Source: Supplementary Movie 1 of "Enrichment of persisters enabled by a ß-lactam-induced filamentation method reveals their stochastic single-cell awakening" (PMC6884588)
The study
The authors work on persisters, the rare cells in a bacterial population that temporarily withstand lethal antibiotic doses without being genetically resistant. They develop a way to enrich these cells from Escherichia coli cultures, using the ß-lactam antibiotic cephalexin, which targets penicillin-binding protein 3 (FtsI), and then study single cells.

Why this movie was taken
It shows how ordinary cells, not enriched for persisters, respond to the drug. E. coli K-12 MG1655 from an exponential-phase culture were washed and seeded on a 2% agarose pad made with rich medium (Mueller-Hinton broth) containing 50 µg/ml cephalexin, and kept at 37 °C. Single panel, greyscale transmitted light (it looks like phase contrast, with cells dark on grey; the paper does not name the mode), 60x objective, no fluorescent marker mentioned. The printed clock runs from 10 to 620 min over 62 frames, about 10 min apart. Scale bar 5 µm.

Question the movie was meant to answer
What happens to the shape, size and integrity of individual exponential-phase cells during continuous exposure to cephalexin, and when?

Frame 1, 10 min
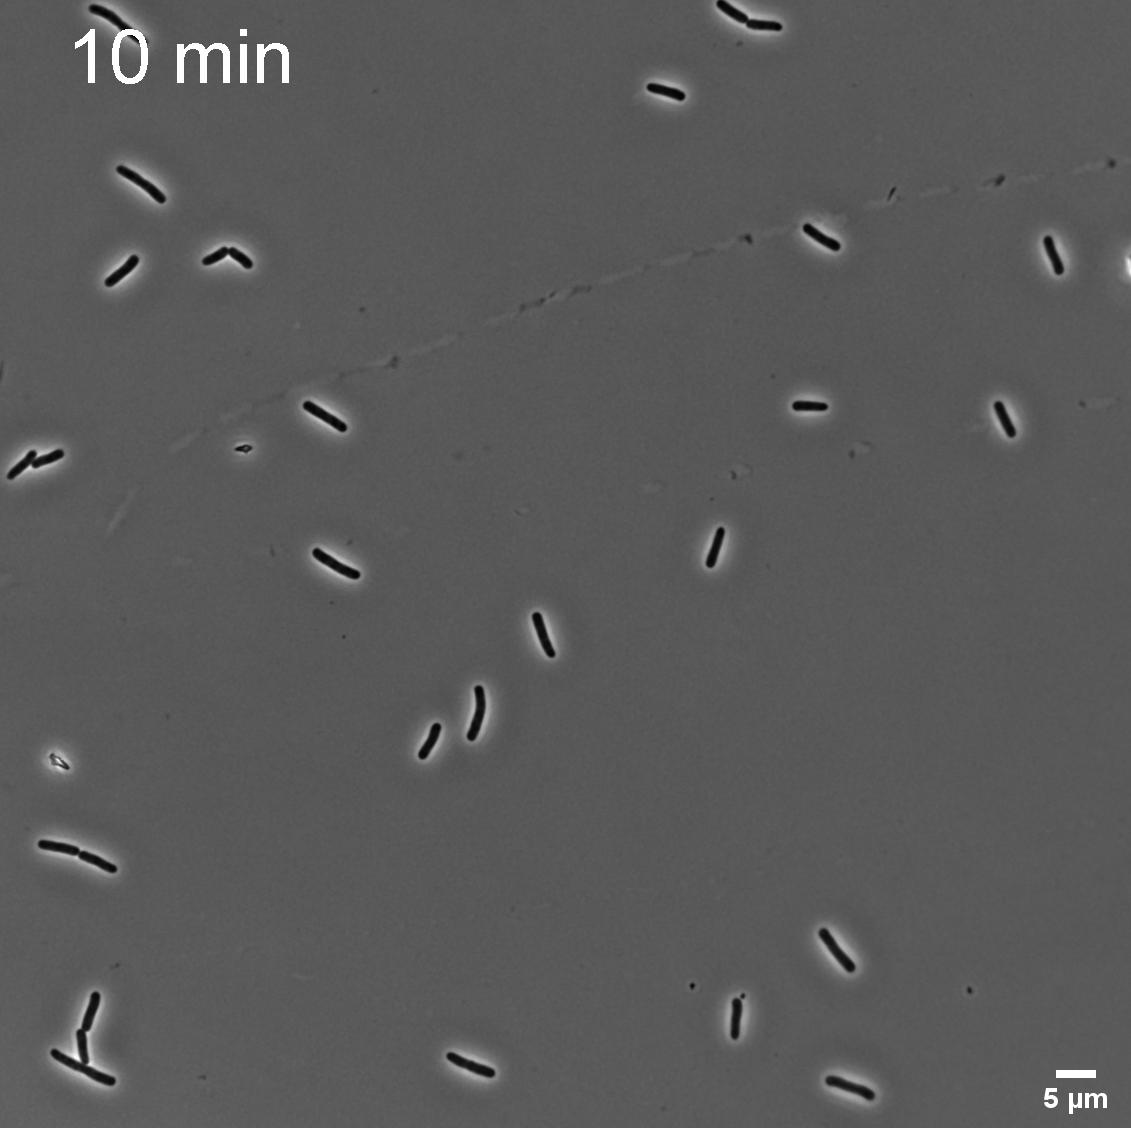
These E. coli are rods held in shape by a peptidoglycan sacculus that bears their turgor pressure. In normal growth, the elongation machinery (organised by MreB, with PBP2) inserts new wall along the sides. Once chromosomes have replicated and separated, an FtsZ ring at midcell recruits the divisome, where FtsI, the transpeptidase cephalexin inhibits, crosslinks the septal wall that becomes two new poles. In rich medium at 37 °C this cycle is known to take roughly 20-30 min. The experiment asks what happens when septum building is blocked while growth, replication and side-wall synthesis can continue, and how long the envelope tolerates that.

At 10 min the cells still look like an ordinary exponential population: smooth rods, mostly about 4-7 µm long and about 1 µm wide, evenly phase-dark, which indicates dense, retained cytoplasm. The spread in length fits cells caught at different cycle stages. Several sit end to end or bent at a junction, so they are probably sisters that had finished, or nearly finished, septation before the drug took hold. No intact rod shows a bulge or loss of contrast. Two small, shrivelled outlines are possibly cells that died before filming, or debris, and cannot be credited to cephalexin.

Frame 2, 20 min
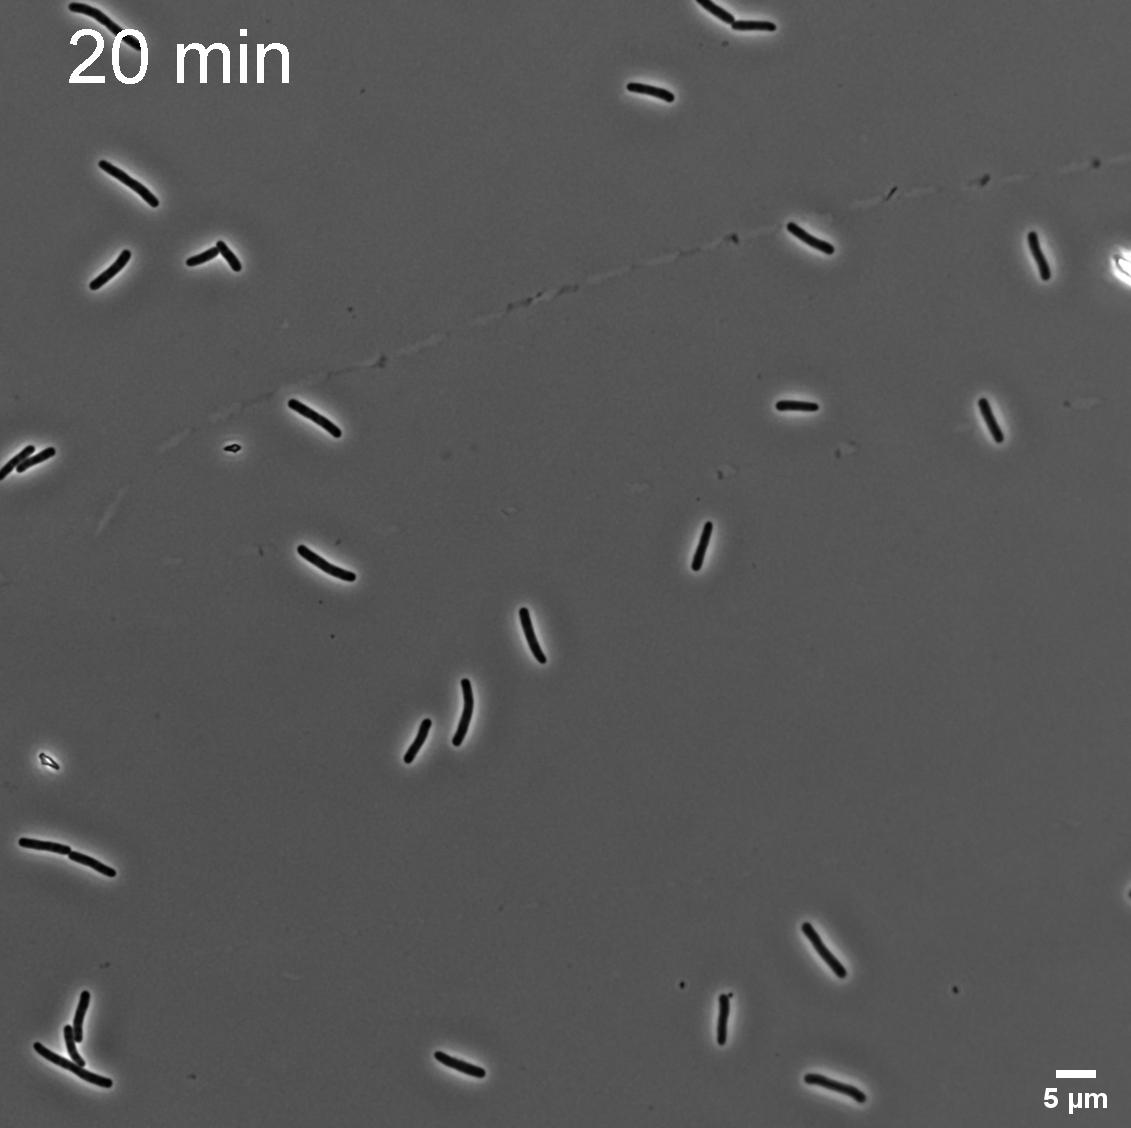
The cells are still growing vigorously, and the new wall is going into their length. Rods that can be followed from end to end are about a fifth longer than 10 min earlier. One of the longest went from roughly 7 to 9 µm, and short ones gained a similar fraction. That rate implies a doubling time of about 35 min, while width stays near 1 µm. The side-wall machinery therefore appears to be working, as expected if cephalexin mainly spares PBP2 and blocks FtsI.

No isolated rod has split, even among the longest, but 10 min is too short to prove that division has stopped. In several end-to-end pairs the sisters have slid alongside each other or folded more sharply, so those had probably already separated, and their elongation is now pushing the touching poles past one another. Every intact rod remains smooth and phase-dark, giving no sign of envelope failure.

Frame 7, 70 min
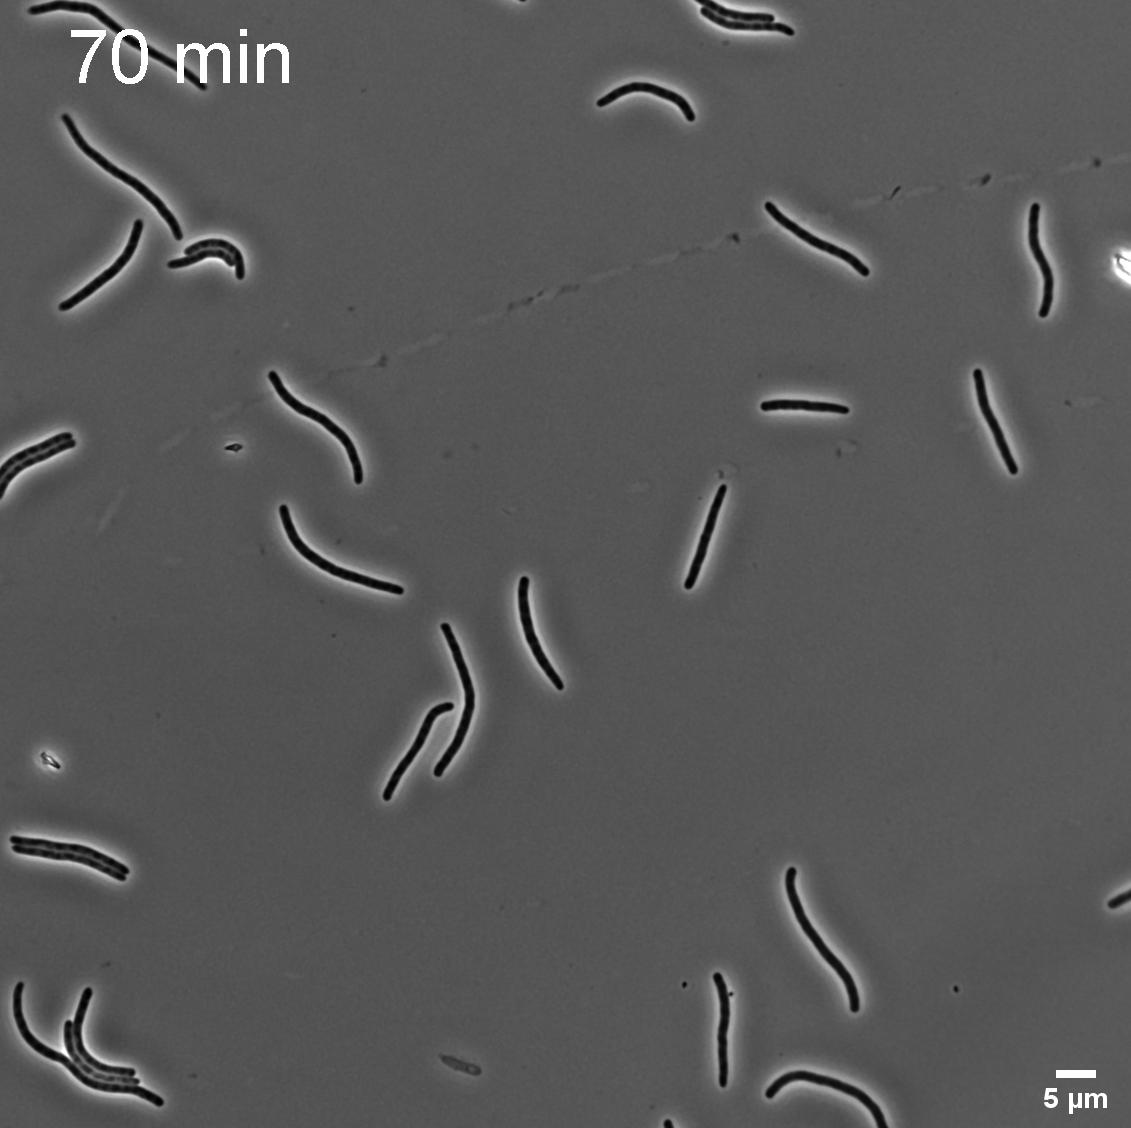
The cells now keep growing without dividing, so rods are becoming filaments. Those that can be followed end to end have reached roughly 2-2.6 times their length at 20 min, and some now exceed 20 µm, while width stays near 1 µm. This implies doubling in about 40-45 min, somewhat slower than the rough early estimate. No filament has split, although more than one normal cycle has passed; this fits FtsI inhibition with side-wall synthesis still active. One long filament is kinked near its middle, possibly at a stalled septum. The filaments bend, probably buckling as they lengthen against the agarose, and neighbouring cells slide into parallel pairs.

One short cell behaved differently. It stopped elongating and shrank from about 7.4 to 6.4 µm by 40 min, had partly lost its dense cytoplasm at 50 min, and by 60 min was a pale ghost. Contents therefore drained over more than one 10-min step, indicating a failed envelope. Because it died without filamenting or visibly bulging, it may already have been damaged, so cephalexin cannot be firmly blamed. The filaments themselves remain dark and intact.

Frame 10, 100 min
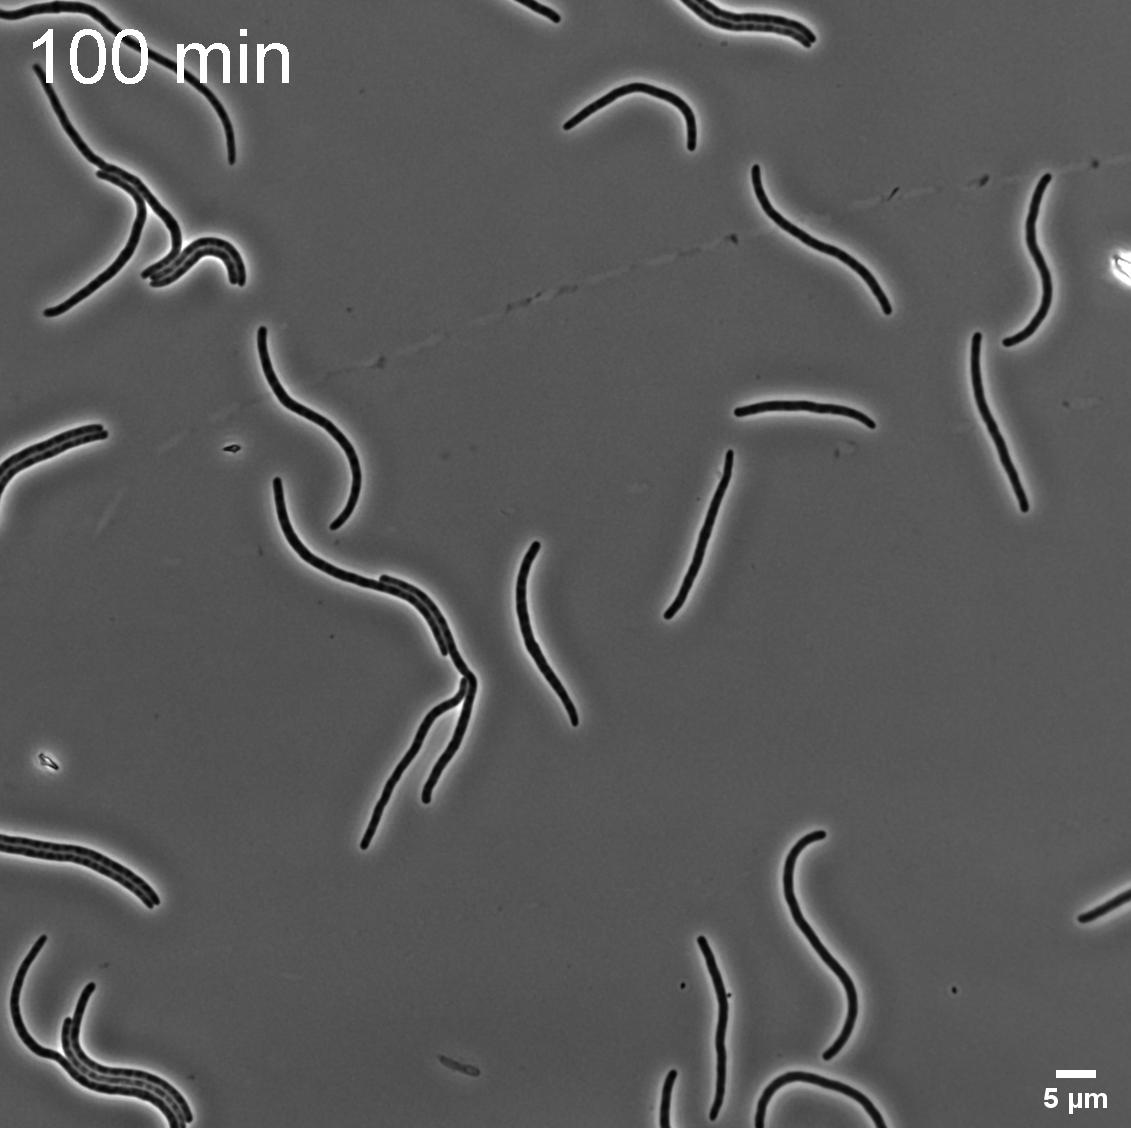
The filaments are still adding side wall and cytoplasm exponentially, with no sign that the division block is slowing growth. Those I can trace end to end lengthened about 1.6-1.7-fold in 30 min (for example, roughly 13 to 22 µm), a doubling time near 40 min, and short and long ones gained similar fractions. Because longer cells add more wall per minute, insertion is probably spread along the whole cylinder, as MreB-guided synthesis would do. Width stays near 1 µm, no isolated filament has divided, and all stay phase-dark without bulges, so the sacculus is still holding turgor.

Filaments now curve into S-shapes and hooks, and neighbours that meet slide alongside each other. The kinked filament sharpened as a neighbour's growing pole reached its bend. That push probably contributes, so the kink alone is weak evidence for a stalled septum; an unresolved junction there remains possible. The earlier ghost is unchanged, and no further cell has lysed.

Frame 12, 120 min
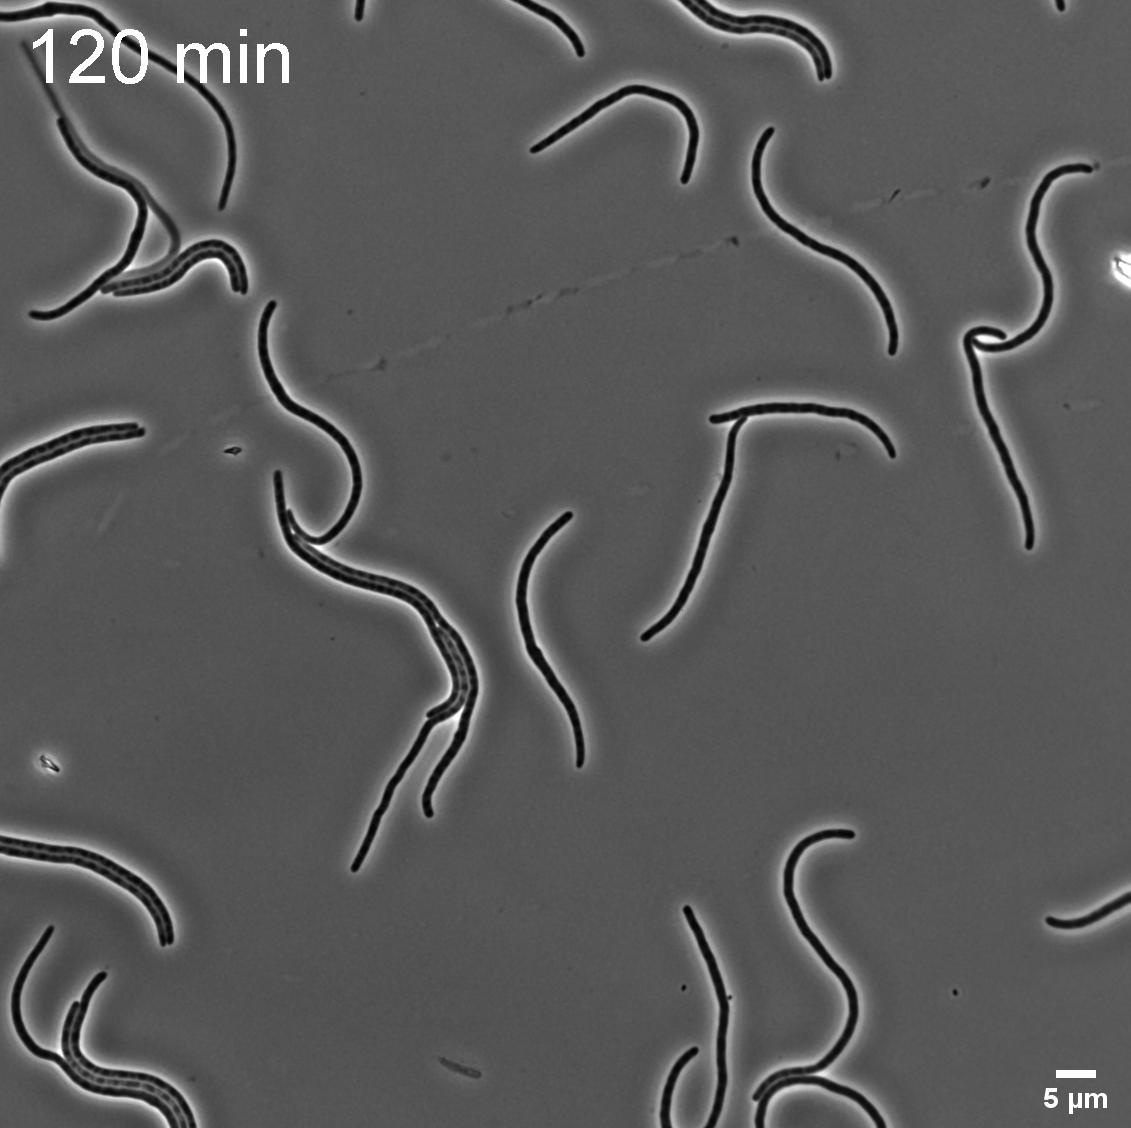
The first filament now dies: a cell roughly 40 µm long, dark at 110 min, has become a pale ghost by 120 min, so its envelope failed within one 10-min step. Paling runs along its whole traceable length, consistent with one undivided cytoplasm draining through a breach. No bulge is visible beforehand, and the ghost keeps its thin, curved outline, so the sacculus probably tore locally rather than collapsing. Cephalexin-weakened wall, perhaps at a blocked division site, is a likely cause, but the rupture point is not resolved. Neighbours touching it stay dark, so failure is cell by cell.

Surviving filaments still grow exponentially, lengthening about 1.4-fold in 20 min (one from roughly 24 to 34 µm), and none has divided. The earlier kink has opened into a rounded curve as its neighbour slid past, and another filament's pole has folded into a hook on contact. Both favour pushing over a stalled septum as the cause of sharp bends.

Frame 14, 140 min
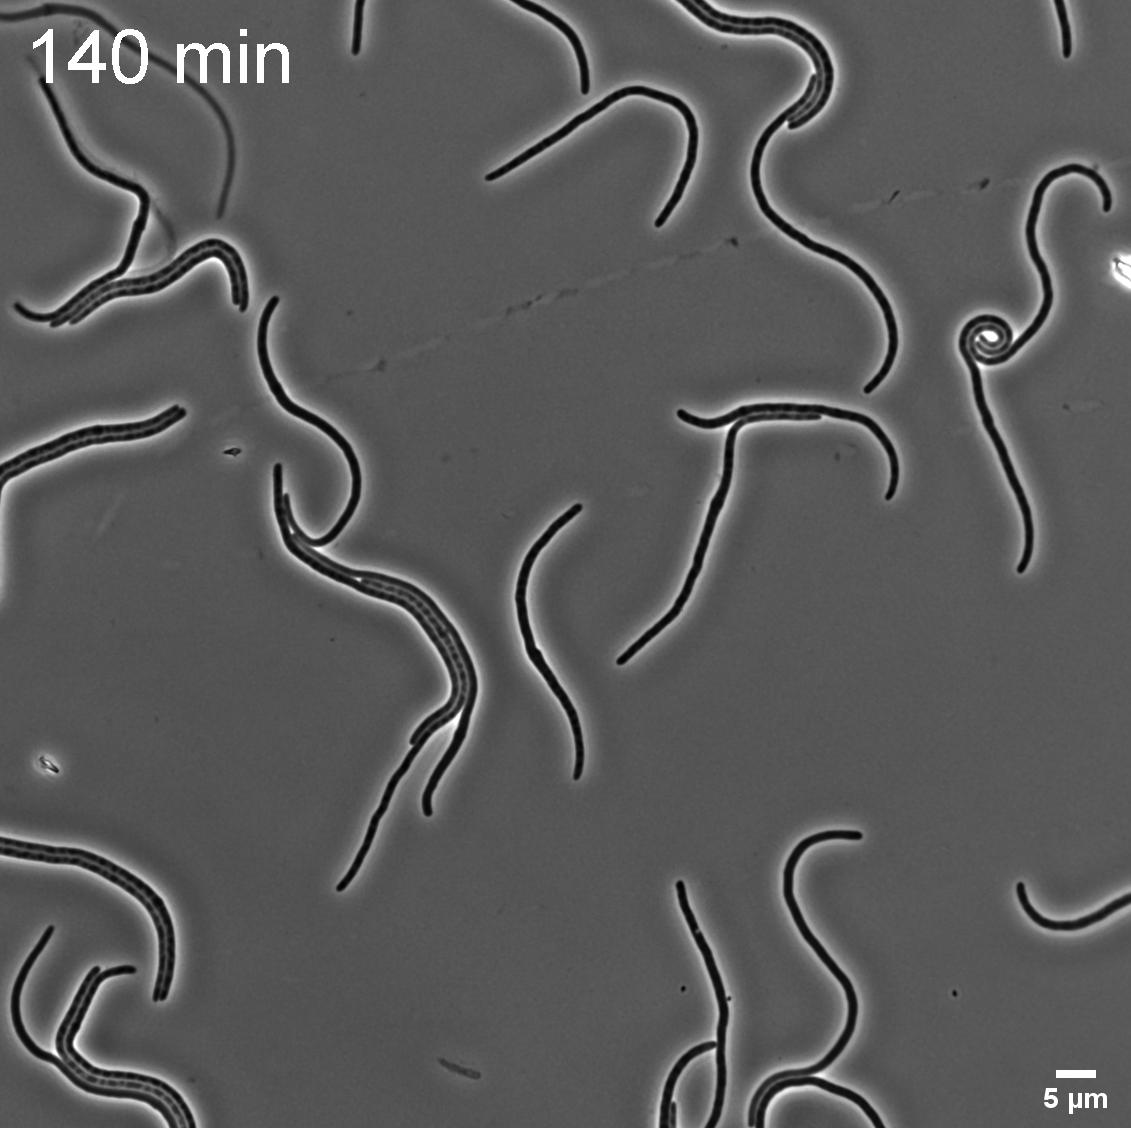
The population is now splitting into filaments that keep growing, filaments that are stalling and filaments that burst. Some still lengthen about 1.4-fold in 20 min; the arched filament went from roughly 34 to 47 µm. The isolated mid-field filament, now about 41 µm long, gained only about 8%, although it looks dark and intact. Blocked division therefore no longer leaves elongation equally untouched. Sustained envelope stress or limits on wall-precursor supply could explain this, but the images cannot separate them. The mid-field filament also carries a local thickening at its bend, roughly 1.4 µm across against 1.0 µm elsewhere, perhaps an early wall defect at a blocked division site.

A second long filament, dark at 130 min, is a pale, mostly thin ghost by 140 min, so again its cytoplasm escaped within one frame step. It had a slight thickening near the top of its arch beforehand, and small fragments now lie just outside it nearby, so the wall possibly gave way there. The first ghost has nearly lost its remaining contrast, probably as residual contents leaked out.

Still no isolated filament has divided. Among the fast growers, poles slide along neighbours, and one touching pair has wound into a tight spiral, which fits continued elongation against contact and agarose constraint.

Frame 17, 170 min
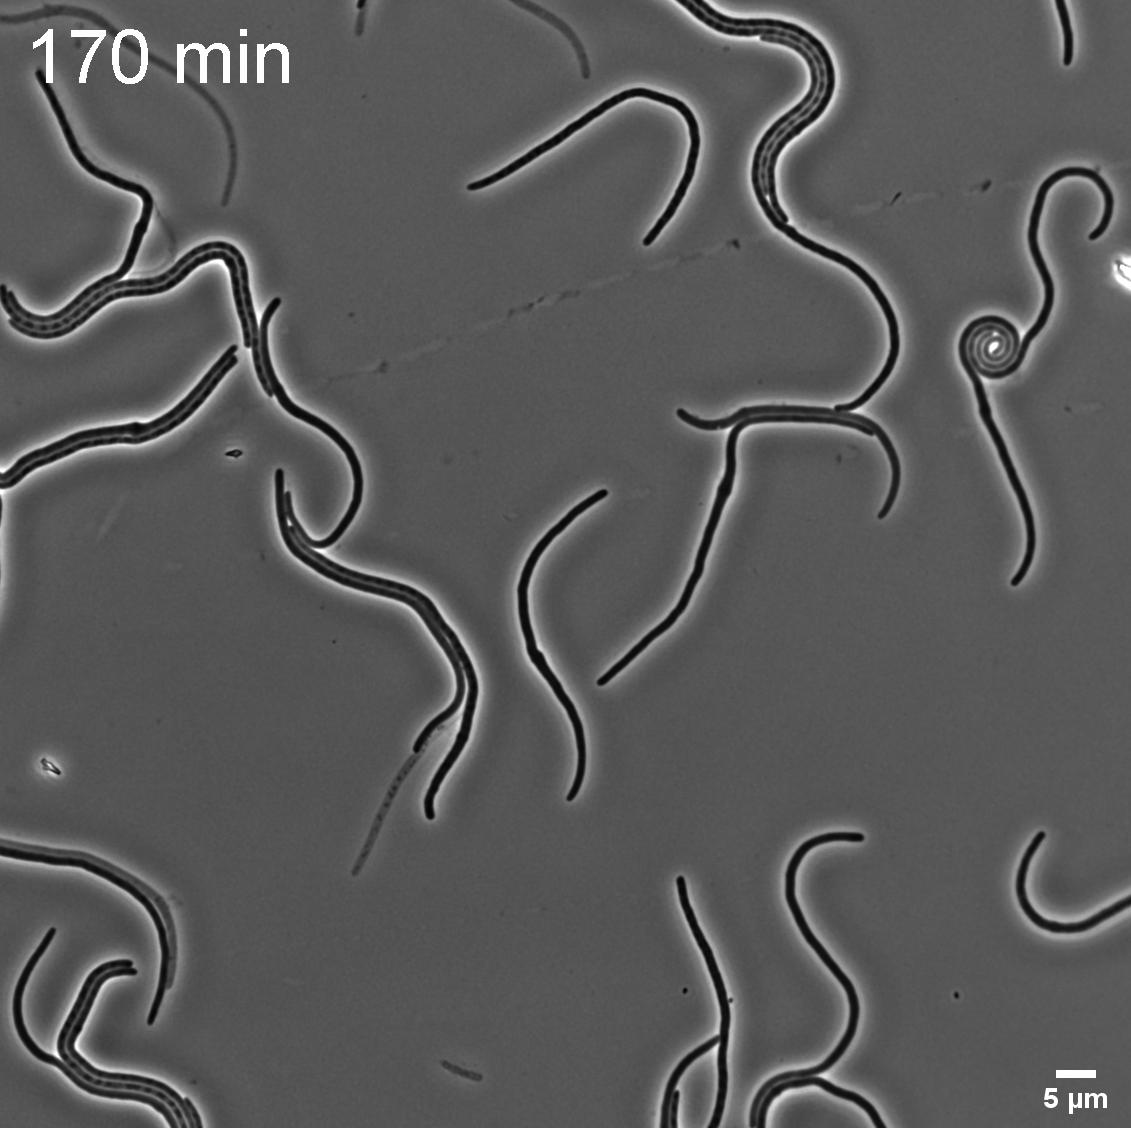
Lysis is now removing filaments faster than before, and it often strikes at a local thickening. A filament in the central bundle lost its dense cytoplasm by 150 min. By 160 min two stretches at the top edge had paled together, possibly both ends of one filament arching out of view, and so had one partner of the lower-left pair. That partner had a small thickening at its bend at 140-150 min, and material now lies outside the wall at the same place, so it probably burst there and drained through a local breach. Its touching partner stayed dark. Elsewhere, cephalexin-treated E. coli form bulges within seconds that swell for minutes before lysis (PMC8372035), so 10-min steps would miss most of that sequence. The long filament lying across the T-shaped group is also paler, perhaps leaking.

Some survivors still elongate strongly: poles slid about 10-13 µm along or beyond neighbours, and the spiral pair wound further. The arched filament gained only about 11% in 30 min. The mid-field filament gained about 15%, nearly all of it between 150 and 160 min, so its growth paused and resumed before stopping again. Its thickening persisted without rupture, so such a defect is not immediately lethal. Similar thickenings mark the lower arm of the T-shaped group and the left pair, possibly at blocked division sites, although no constriction is resolved. No isolated filament divided.

